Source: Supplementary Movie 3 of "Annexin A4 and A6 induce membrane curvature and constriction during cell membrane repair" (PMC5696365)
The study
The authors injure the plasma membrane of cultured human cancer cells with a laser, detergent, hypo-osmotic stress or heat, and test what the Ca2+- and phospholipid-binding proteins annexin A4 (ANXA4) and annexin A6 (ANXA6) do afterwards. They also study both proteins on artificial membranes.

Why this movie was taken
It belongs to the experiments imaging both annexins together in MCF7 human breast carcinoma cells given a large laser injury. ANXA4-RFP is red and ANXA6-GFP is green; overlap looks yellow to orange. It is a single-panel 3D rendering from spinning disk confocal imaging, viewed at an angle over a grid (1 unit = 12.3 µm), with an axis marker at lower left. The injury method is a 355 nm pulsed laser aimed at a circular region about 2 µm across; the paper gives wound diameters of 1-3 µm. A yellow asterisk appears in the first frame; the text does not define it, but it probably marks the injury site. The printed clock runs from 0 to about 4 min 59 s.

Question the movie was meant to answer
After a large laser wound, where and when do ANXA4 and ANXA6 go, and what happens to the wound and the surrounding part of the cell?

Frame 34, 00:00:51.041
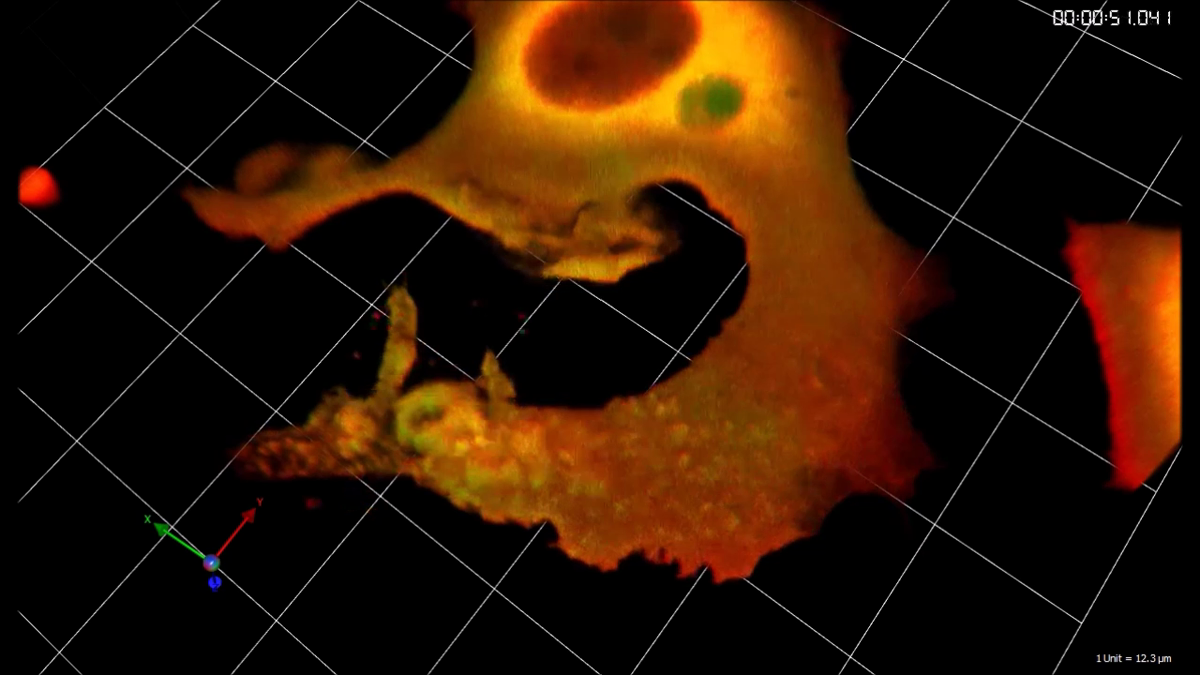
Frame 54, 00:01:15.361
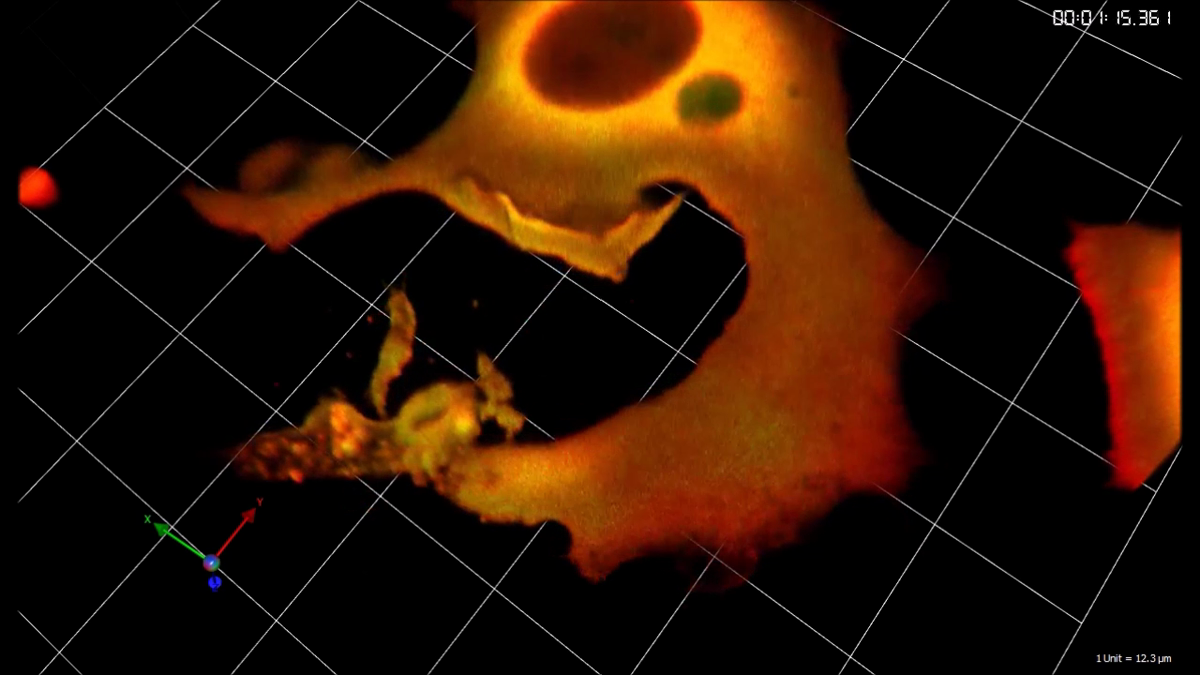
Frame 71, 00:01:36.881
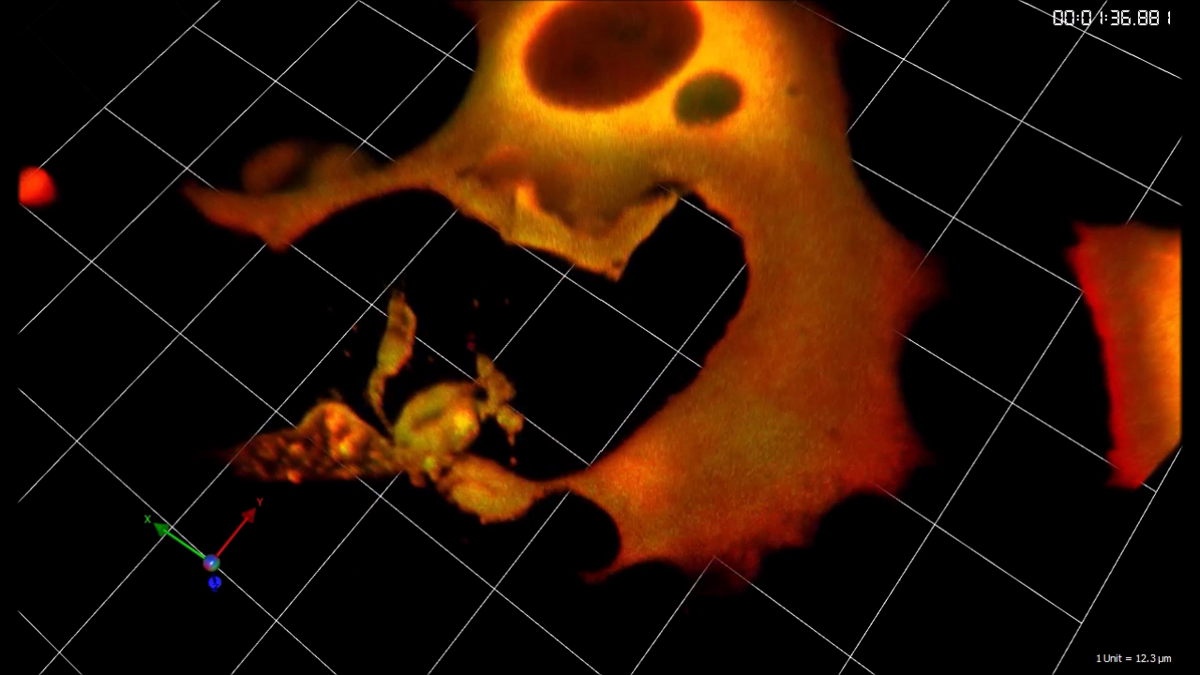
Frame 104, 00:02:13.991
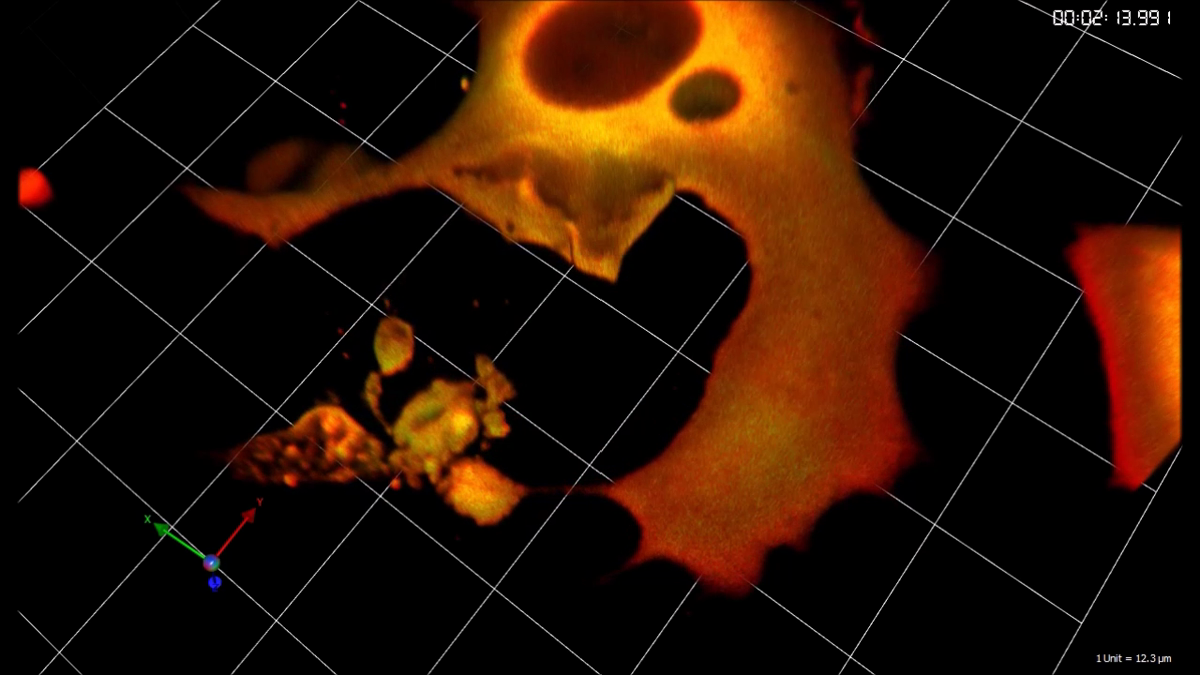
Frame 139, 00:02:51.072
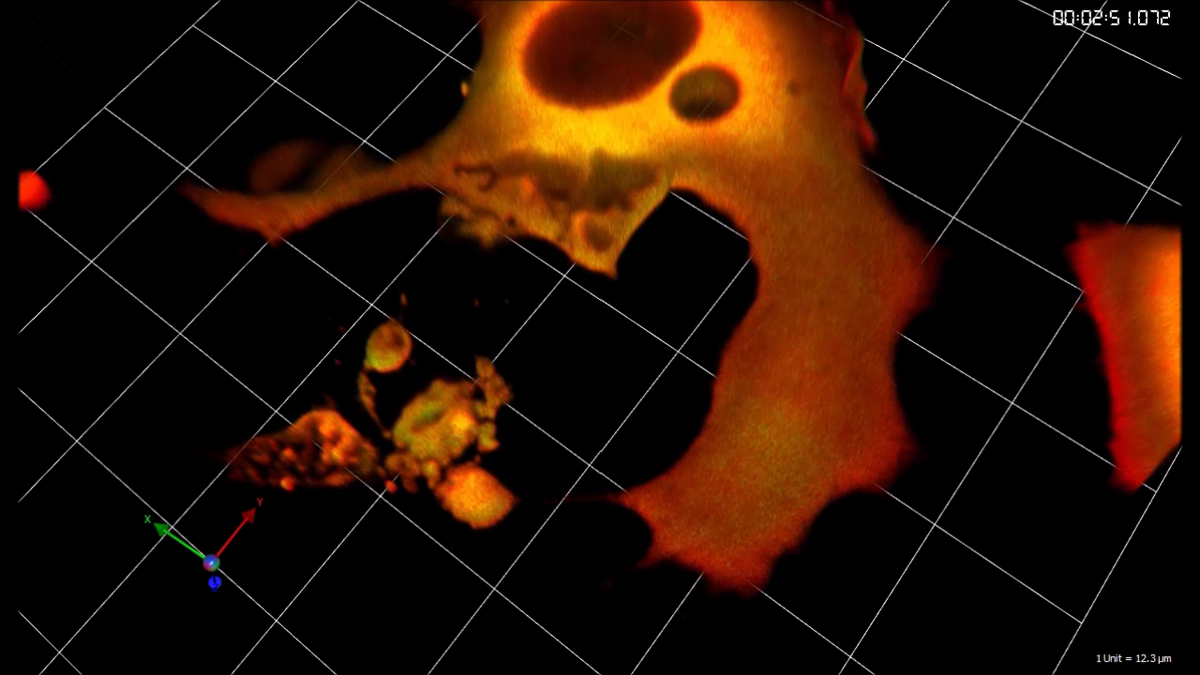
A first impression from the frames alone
The arm recovers its diffuse annexin pattern before the neck forms, and the discarded stump looks partly recovered too. Seen: speckles still cover the arm at frames 36-43 and are gone by about frame 50 (1:08). The waist is only clear at frame 64 (1:26), and the thread is lost near frames 114-121. At frames 50-64 the segment on the wound side of the future neck is also fairly smooth, although more ANXA6-leaning than the arm. Inference: Ca2+ influx into the arm was probably curbed before any severing, perhaps at the border between collar and stump. Cutting at the neck would then be a later contractile event, not the act that sealed the cell. This weakens the earlier note that placed the working seal at the neck. Alternatively, Ca2+ stayed high in the stump and its annexins were bound but evenly spread, as its different marker balance could suggest.

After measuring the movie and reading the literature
Annexins disperse before the damaged arm pinches off
In one laser-wounded cancer cell, the membrane-bound repair proteins spread out evenly again in the cell arm, and at first in the piece about to be discarded, before the arm narrowed to a thin neck. The cut at the neck may therefore not be what sealed the cell, but no calcium or leak signal was recorded to prove it.

The decisive tests are missing: this cell carried no Ca2+ sensor and no leak dye, and contraction was not blocked. What follows is the order of events in one cell, the only one of the movies opened that shows excision.

When Ca2+ enters a wounded cell, annexins bind membranes and the cell looks speckled; when Ca2+ falls they usually disperse. Here speckling peaks at 30-34 s while the hole is shrinking, and the dark hole is gone by 41 s. Speckling then falls and reaches its pre-injury level by about 68 s beside the collar, at the future neck and in the near arm. At that time the future neck is still 104 px wide, against 127 px at first. It collapses to 36 px at 86 s and 12 px at 97 s. The observation is therefore confirmed, with two limits. Slow narrowing starts at about 44 s and overlaps the clearing. Numbers from the mid arm are weak: some texture measures and blob counts there do not fall, though the views show speckles going.

The segment to be discarded clears like the arm, but becomes textured again from 79 s, by folding or by renewed leakage; I cannot tell which. Its greener balance existed before injury, so it says nothing about Ca2+. The wound-side tongue stays speckled throughout. A cleft appears beside the collar at 58 s, opening into gaps later, which supports the reader's guess about where the arm was first divided.

I read this, at about 55%, as Ca2+ entry curbed at the hole or the collar border, followed by a later contractile cut. A wild-type ANXA4 cell clears after hole closure with no excision, and an ANXA6-depleted cell keeps both hole and speckles. The main evidence against is the trimer-mutant clip: its speckles vanish within 5 s while a dark wound patch remains, and such cells take up most dye. Dispersal alone does not prove sealing.

The paper already reports closure, annexin return and then excision, but its figure of this cell jumps from 20 to 133 s. Annexin return as a resealing marker, compartment borders and torn protrusions are known from toxin-injured cells (PMC3931818). What remains is the finer timing and the briefly recovered, discarded segment, in one cell. The earlier excision paper could not be opened.

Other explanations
1. Annexins disperse although the wound still leaks (Ca2+ pumping or buffering, or transient binding): about 20%. For: TrimMut clip, stump re-texturing. Against: wild-type clip, siRNA cell, tongue that stays speckled. Not excluded.

2. Ca2+ stays high in the stump with annexins bound but evenly spread: about 10%. For: re-texturing from 79 s. Against: pre-injury texture and G/R evenness at 68 s (9.9% to 4.5%, pre-injury 4.1%); the marker balance is pre-existing.

3. Contrast lost by thickening, focus or display: about 8%. For: the segment brightens (green 90 to 121) and red reaches 8% near-saturation. Against: green is unsaturated and absolute band-pass SD falls 8.4 to 4.1; near arm clears without brightening (51 to 42).

4. The neck is the first seal: about 7%. Predicts speckles until pinching and a step at the neck; neither is seen. It could still be the final, durable seal if the stump later leaked.

5. Shared cause (compatible with the best reading): falling Ca2+ or whole-arm retraction drives both clearing and pinching. The near coincidence with fast narrowing, one stack, cannot be read as cause in one cell.

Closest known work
Nearest: PMC3931818 (opened). Annexin A1 return to cytoplasm in neurites, protrusions and blebs is read as successful resealing; contraction wrenches perforated protrusions apart; annexin marks a 'clear demarcation' between permeabilised and intact compartments. Same: the read-out, the border, the tearing. Differs: toxin, annexin A1, and the passages read give no clearing-before-neck timing in one laser-wounded arm. Left as new: that timing and the temporarily recovered stump, n = 1.

PMC6802926 (opened): same group, sealing then excision. PMC8877144 (passages read): ANXA1 returns to cytosol after resealing while ANXA4/A6 stay in the cap. PMC11387490 (passages read): actomyosin-septin repair domains. PMC4026250 (excision paper): not available, so its movies may already show this.

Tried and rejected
Clearing wave outward from the wound: half-times 51, 55, 51, 68, 51, 41, 41 s are not ordered, rejected. 'The collar never clears': withdrawn after edge-normalised measurement, replaced by the tongue. Late rise near the retracting arm tip: edge effect. Arm-rim region of a check: dominated by a green gradient, discarded. Arm blob counts: did not fall, reported as against. Nuclear ANXA4 falls 183 to 83 by 93 s, slowing after about 72 s: compatible but not specific. Clearing as proof of sealing: rejected because of the TrimMut clip.

